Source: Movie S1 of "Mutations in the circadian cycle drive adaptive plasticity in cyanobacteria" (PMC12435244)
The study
The authors grew the rod-shaped cyanobacterium Synechococcus elongatus PCC 7942 for about 1,200 generations under continuous strong light, high temperature and high CO2, then compared the evolved strain and single-mutation strains with the wild type, including their circadian gene expression.

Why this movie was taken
It is the wild-type reference in a set of four time-lapses of the same reporter in different strains. The cells carry YFP-LVA driven by the promoter of sigC (a sigma factor gene used to read out clock-controlled transcription), inserted at a neutral genomic site. Cultures were pre-synchronised for 72 h in light-dark cycles, then filmed in continuous light (60 µmol photons m-2 s-1, 30 °C, atmospheric CO2). Green is presumably YFP; red is not explained in the available text and may be the cells' own pigment fluorescence (unsure). Single panel; printed clock 0.00 to 70.50 hours, about 45 min per frame if evenly spaced. Scale bar 10 µm.

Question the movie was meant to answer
How does the PsigC reporter signal in individual wild-type cells and their descendants behave over about three days of constant light?

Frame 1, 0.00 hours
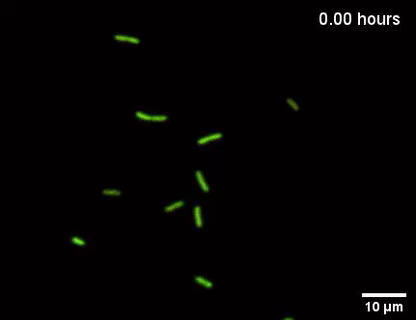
Each rod is a single *Synechococcus elongatus* cell that grows by photosynthesis and carries its own circadian clock. From other work, KaiA and KaiB drive KaiC through a roughly 24-hour phosphorylation cycle. SasA and CikA pass its phase to the transcription factor RpaA, whose phosphorylated form builds up toward subjective dusk and, directly or through sigma factors, sets daily rhythms in promoters such as PsigC, which peaks once per circadian cycle in single cells under constant light [PMC5199125]. Because the LVA tag marks YFP for proteolysis, the signal should follow recent promoter activity, though dilution by growth also lowers it. Daughters inherit Kai proteins and usually their mother's phase. In constant light no external cue remains, so any rhythm that persists, and stays aligned among relatives, must come from the clock.

At the start, about ten scattered founders all contain YFP, so PsigC has probably been active recently, provided each cell is healthy enough to degrade old reporter. YFP level differs between them: most are bright, while a few are dimmer, with what is probably pigment fluorescence relatively more evident. This could reflect expression noise, cell health or imperfect synchrony; one frame cannot give phase. Lengths of about 3 to 7 µm suggest mixed cell-cycle stages, and the longest cell has a faint mid-cell gap, probably a forming septum. Whether entrainment or the clock clusters their divisions cannot be told from one frame.

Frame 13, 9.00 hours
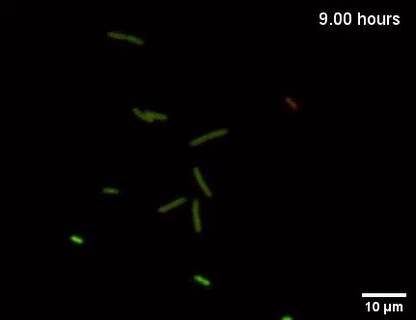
The growing cells have shut PsigC down together: YFP falls steeply in six founders over the first 4.5 hours or so, then stays low to 9 hours. These cells lengthen only about 1.5-fold, mostly after the steep fall, so dilution cannot explain it. Transcription has probably dropped while proteolysis clears the LVA-tagged YFP, as expected if their clocks are moving together toward the trough. One fall is not yet a rhythm, and adjustment to filming conditions could contribute.

The longest founder has divided, supporting the suspected septum; its daughters slide alongside each other, both similarly dim.

Five other founders do not grow. Three stay comparatively bright, and the two that lie fully in view lose only about a quarter of their YFP, which argues against a field-wide loss of illumination or focus. They may be damaged or starved of energy, unable to degrade YFP, so their signal is a doubtful clock readout. The other two are dimmer; one now shows mainly the presumed pigment signal.

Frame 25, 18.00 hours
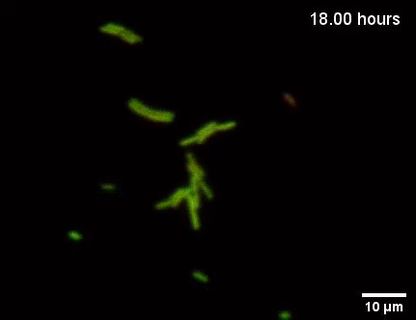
The growing cells switch PsigC back on. YFP starts rising at about 10.5 to 12 hours, is high by 15 to 16.5 hours, and is already easing in several lineages by 18 hours. Growth dilutes YFP, so a rise in elongating cells means synthesis outpaces loss, probably because RpaA-dependent output has turned over. This recovery in unchanging light favours the clock over adjustment to filming as the cause of the earlier fall, but one trough is not a period. Lineages are slightly offset: the earlier-divided pair brightens first, and the longest undivided cell last, roughly two hours behind, so its descendants are still near their peak at 18 hours.

The non-growing founders fade or stay flat, so the rebound is not a field-wide imaging change, and they lose too little between 15 and 18 hours for softer focus to explain all of the easing.

The other five growing founders divide between about 10.5 and 15 hours, at roughly 8 to 13 µm, and sisters slide together. Such clustering could be clock control: in other work division is most likely just before subjective dusk and scarce just after it [PMC6275512]. Shared growth history after entrainment could also cluster divisions.

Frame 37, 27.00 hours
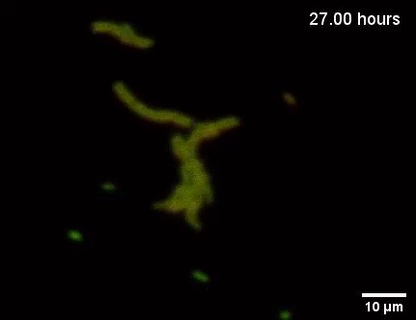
The growing lineages turn PsigC down again, so each has now gone through a fall, a rise and a second fall in unchanging light, as expected of a self-sustained clock rather than a lone response to filming. Most of the YFP loss comes between 18 and about 22.5 hours, after which signal stays low to 27 hours. Focus is soft, but YFP also drops relative to the presumed pigment signal, and three non-growing founders stay comparatively bright, so blur or lamp drift is not enough to explain it.

The curved lineage nearly doubles its span over the nine hours, so dilution contributes more than in the first fall; reduced transcription and LVA-directed proteolysis probably supply the rest. The lineage nearest it keeps YFP until about 21 hours, a small phase or expression difference that later narrows.

Elongating cells bring neighbouring lineages into contact, and new septa cannot be resolved. A daily rhythm predicts the next rise near 36 hours.

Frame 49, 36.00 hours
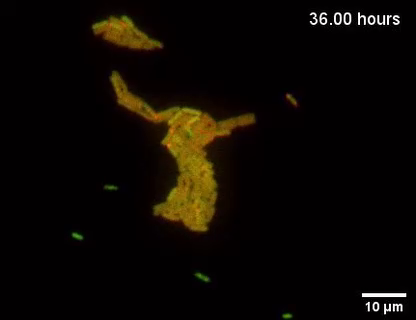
The growing lineages begin turning PsigC on for a second time. YFP stays low through about 33 hours, strengthens in some cells by 34.5 hours and is more widely raised by 36 hours, as the daily rhythm predicted. The first rise began by about 12 hours, so these onsets are roughly a day apart in constant light, which strongly supports a running clock. The non-growing founders show no matching rise after 30 hours, and the colonies brighten while expanding, so new synthesis must outpace dilution and proteolysis.

The rise is uneven. Cells where the lineages meet and along one edge of the separate colony lead, while both outer arms lag, perhaps through small phase differences or expression noise. The later of the two arms descends from the founder that brightened last in the first cycle, which hints at inherited phase.

The curved lineage kinks and folds as its elongating cells push against neighbours, and clearer joints suggest several divisions, exact times unknown.

A focus change near 30 hours abruptly strengthens the presumed pigment signal, in a non-growing founder too, so the YFP-to-pigment balance cannot be compared across that step; the YFP rise after it is unaffected.

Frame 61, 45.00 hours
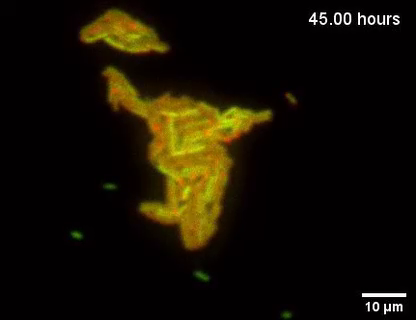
Most growing lineages carry PsigC through a second peak and begin turning it down. YFP climbs after 36 hours, is strongest around 40.5 to 42 hours, then falls in many cells by 45 hours. The first peak came near 15 to 16.5 hours, so the peaks are about 25 hours apart, close to the spacing of the onsets and consistent with a free-running clock. Non-growing founders show no matching pulse; softer focus at the end makes the depth of the fall uncertain.

Cells now differ more. Much of the upper hub, which included the early risers, is already dim by 42 hours while the lower lineage is bright, and the right arm, a laggard at 36 hours, stays bright at 45 hours. That order suggests small phase offsets between lineages, but neighbouring bright and dim cells could also reflect expression noise or overlapping layers.

Continued elongation buckles the packed files and swings a small group of cells outward from the lower lineage.

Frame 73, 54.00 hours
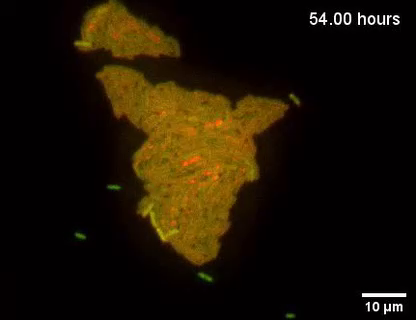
The growing lineages complete their third shutdown of PsigC: YFP falls through about 49.5 hours and stays low in most cells to 54 hours. The earlier fall ended near 22.5 hours, so the troughs also recur roughly a day apart. The colonies keep expanding and fill their gaps, so growth dilutes YFP while proteolysis probably clears it under reduced transcription.

The last cells to dim include several in the hub, a few in the lower lineage and the right arm's edge. The arm's delay fits its late rise, while bright hub cells beside dim ones show that timing or expression also varies within the packed colony.

An end-to-end chain at the lower lineage's margin starts to brighten at about 51 hours, and one cell beside the separate colony by about 53 hours; both stand out by 54 hours while their neighbours are in trough. The rise begins before focus sharpens at 54 hours, so it is a real induction, although the sharpening exaggerates its last step. They may be phase-advanced, well before the expected rise near 60 hours, or very late from the previous peak; the chain, probably close kin, could share an inherited phase.

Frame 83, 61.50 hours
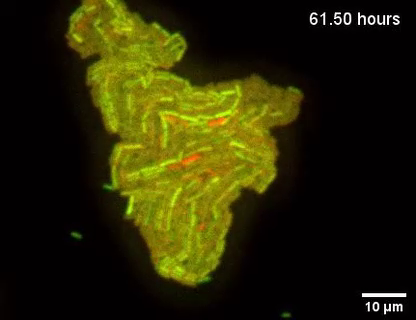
The growing cells switch PsigC on for a third time, as predicted near 60 hours. A few cells brighten at the hub's margins by about 56 hours, whole files by 57.75 hours and most lineages by 61.5 hours. Broad onsets near 12, 34.5 and 58 hours are about 22 to 24 hours apart, strong evidence for a clock free-running across generations. Isolated non-growing founders show no matching rise.

Cells recruit file by file: end-to-end neighbours, probably close kin, brighten together beside dim files. This fits inherited phase with slow drift between branches rather than independent noise in each cell. The right arm lags again, as its lineage did in both earlier cycles, so this offset has been passed down.

The early-bright chain is strongest at about 55.5 to 57.75 hours and fades by about 60 hours while neighbours rise; the single early cell beside the separate colony has already dimmed by 57 hours. Both complete a pulse in antiphase to most of the colony, so their clocks, or their reporter control, are probably out of step; whether ahead or very late remains open.

Growth joins the separate colony to the main mass at about 57 hours. A few pigment-dominated cells inside stay low in YFP, perhaps impaired.

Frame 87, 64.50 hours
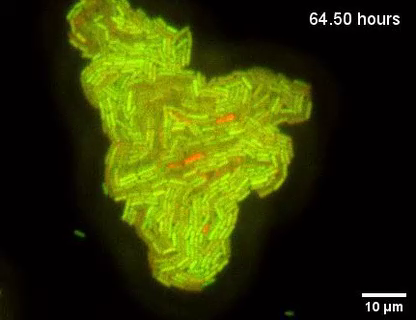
The growing cells carry PsigC into the broad part of its third rise: YFP spreads from the early files to most of their neighbours by 63.75 hours and is high across most lineages by 64.5 hours. The colony still expands, so YFP synthesis must outpace dilution and proteolysis. Sharper focus probably exaggerates the last step, but the isolated non-growing founders do not brighten with it.

The right arm follows last, with a few cells lit by 63 hours and many by 64.5 hours, so its lag is a delay rather than a loss of rhythm. The early arc in the hub stands out less by the end, as neighbours catch up and parts of it seem to fade; those cells may be nearing or passing their peak, though refocusing could contribute. Relatives thus remain loosely aligned, with offsets of a few hours.

The pigment-dominated cells stay low in YFP and hardly lengthen, supporting impairment rather than a late clock phase. The earlier peak spacing predicts maximum signal near 65 to 67 hours.

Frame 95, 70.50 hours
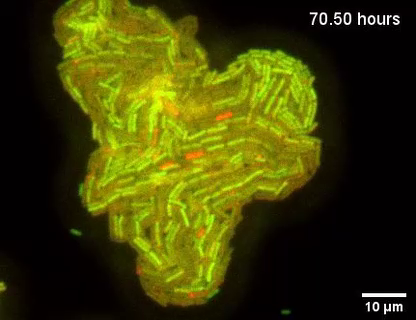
The growing cells pass their third PsigC peak and begin turning it down. YFP is high in most cells to about 66.75 hours, within the predicted window, then drops through file after file. By 70.5 hours, bright strings lie among dim cells. Peaks near 16, 41 and 66 hours are about 25 hours apart, so the clock still sets transcription after three days of constant light. Reduced promoter activity, proteolysis and dilution in the expanding colony probably all contribute; the isolated founders show no matching fall.

Phase spread is now plain. Files in the upper hub dim early, supporting the idea that they were nearing or past their peak, while the right arm stays bright, late for a third cycle. Bright end-to-end strings, probably kin, fit inherited phase with slow drift, although expression differences remain possible.

In the hub, a blurred patch bright in both signals develops from about 68 hours, so cells there are probably being squeezed into a second layer rather than inducing PsigC. The movie ends before this fall reaches its trough.

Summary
*Synechococcus* cells time PsigC with a clock that, from other work, is a KaiABC phosphorylation cycle read out through SasA, CikA and RpaA. The LVA tag lets YFP fall when transcription drops, helped by dilution as cells grow.

Six founders grow and five do not. In the growing cells YFP falls steeply by 4.5 hours, stays low to 9 hours and rises from about 10.5 to 12 hours to a first peak near 16. It is low again from 22.5 to about 33 hours, peaks near 41, reaches a third low around 49.5 to 54 hours, peaks near 66 and is falling at 70.5. Non-growing founders show no matching pulses, so imaging changes alone cannot explain the rhythm.

Meanwhile the growing founders divide by 15 hours, and their descendants merge into a packed colony. Cells rise and fall loosely together, but neighbouring files increasingly differ by a few hours.

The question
PsigC oscillates through generations in constant light, with three rises and colony peaks near 16, 41 and 66 hours, about 25 hours apart. Frames at 9, 27 and 54 hours show lows; those near 16.5, 42 and 64.5 to 66.75 show highs.

The movie answers clearly that the rhythm persists, and partly how individuals behave. Relatives stay loosely aligned, yet bright and dim files coexist at 45, 61.5 and 70.5 hours, and one chain pulses between about 51 and 60 hours while most cells are low or only beginning to rise. Crowding, focus changes and lack of single-cell traces prevent reliable periods, amplitudes or damping. The last fall is incomplete. In the paper's sasAΔ30 movie, growing colonies keep a nearly flat reporter signal with no such pulses, which supports clock output through SasA as the source of these; a full comparison with the evolved strain is beyond this movie.

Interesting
1. Founders are bright at 0 hours, 16 hours before a peak, although cells 16 hours before the third peak are dim. They may carry YFP over from the last dark period, when low energy slowed proteolysis and growth, making the first fall partly clearance. Moderately sure; the phase at filming start is not given. Test: film through the dark-to-light step, with a transcription inhibitor.

2. End-to-end files brighten or dim together beside files in another state (61.5, 70.5 hours), and one side arm, from the founder that brightened last, lags by roughly 2 to 3 hours in all three cycles. A lag this steady favours an inherited phase offset, with slow drift elsewhere, over inherited expression level. Fairly sure of the pattern, less of its cause. Test: lineage tracking with a second, constitutive reporter in a microfluidic device.

3. A few pigment-dominated cells inside the colony keep little YFP and hardly lengthen through the third rise. They may be arrested or damaged descendants, or have lost reporter expression. Unsure. Test: viability stain, then recovery and reporter sequencing.

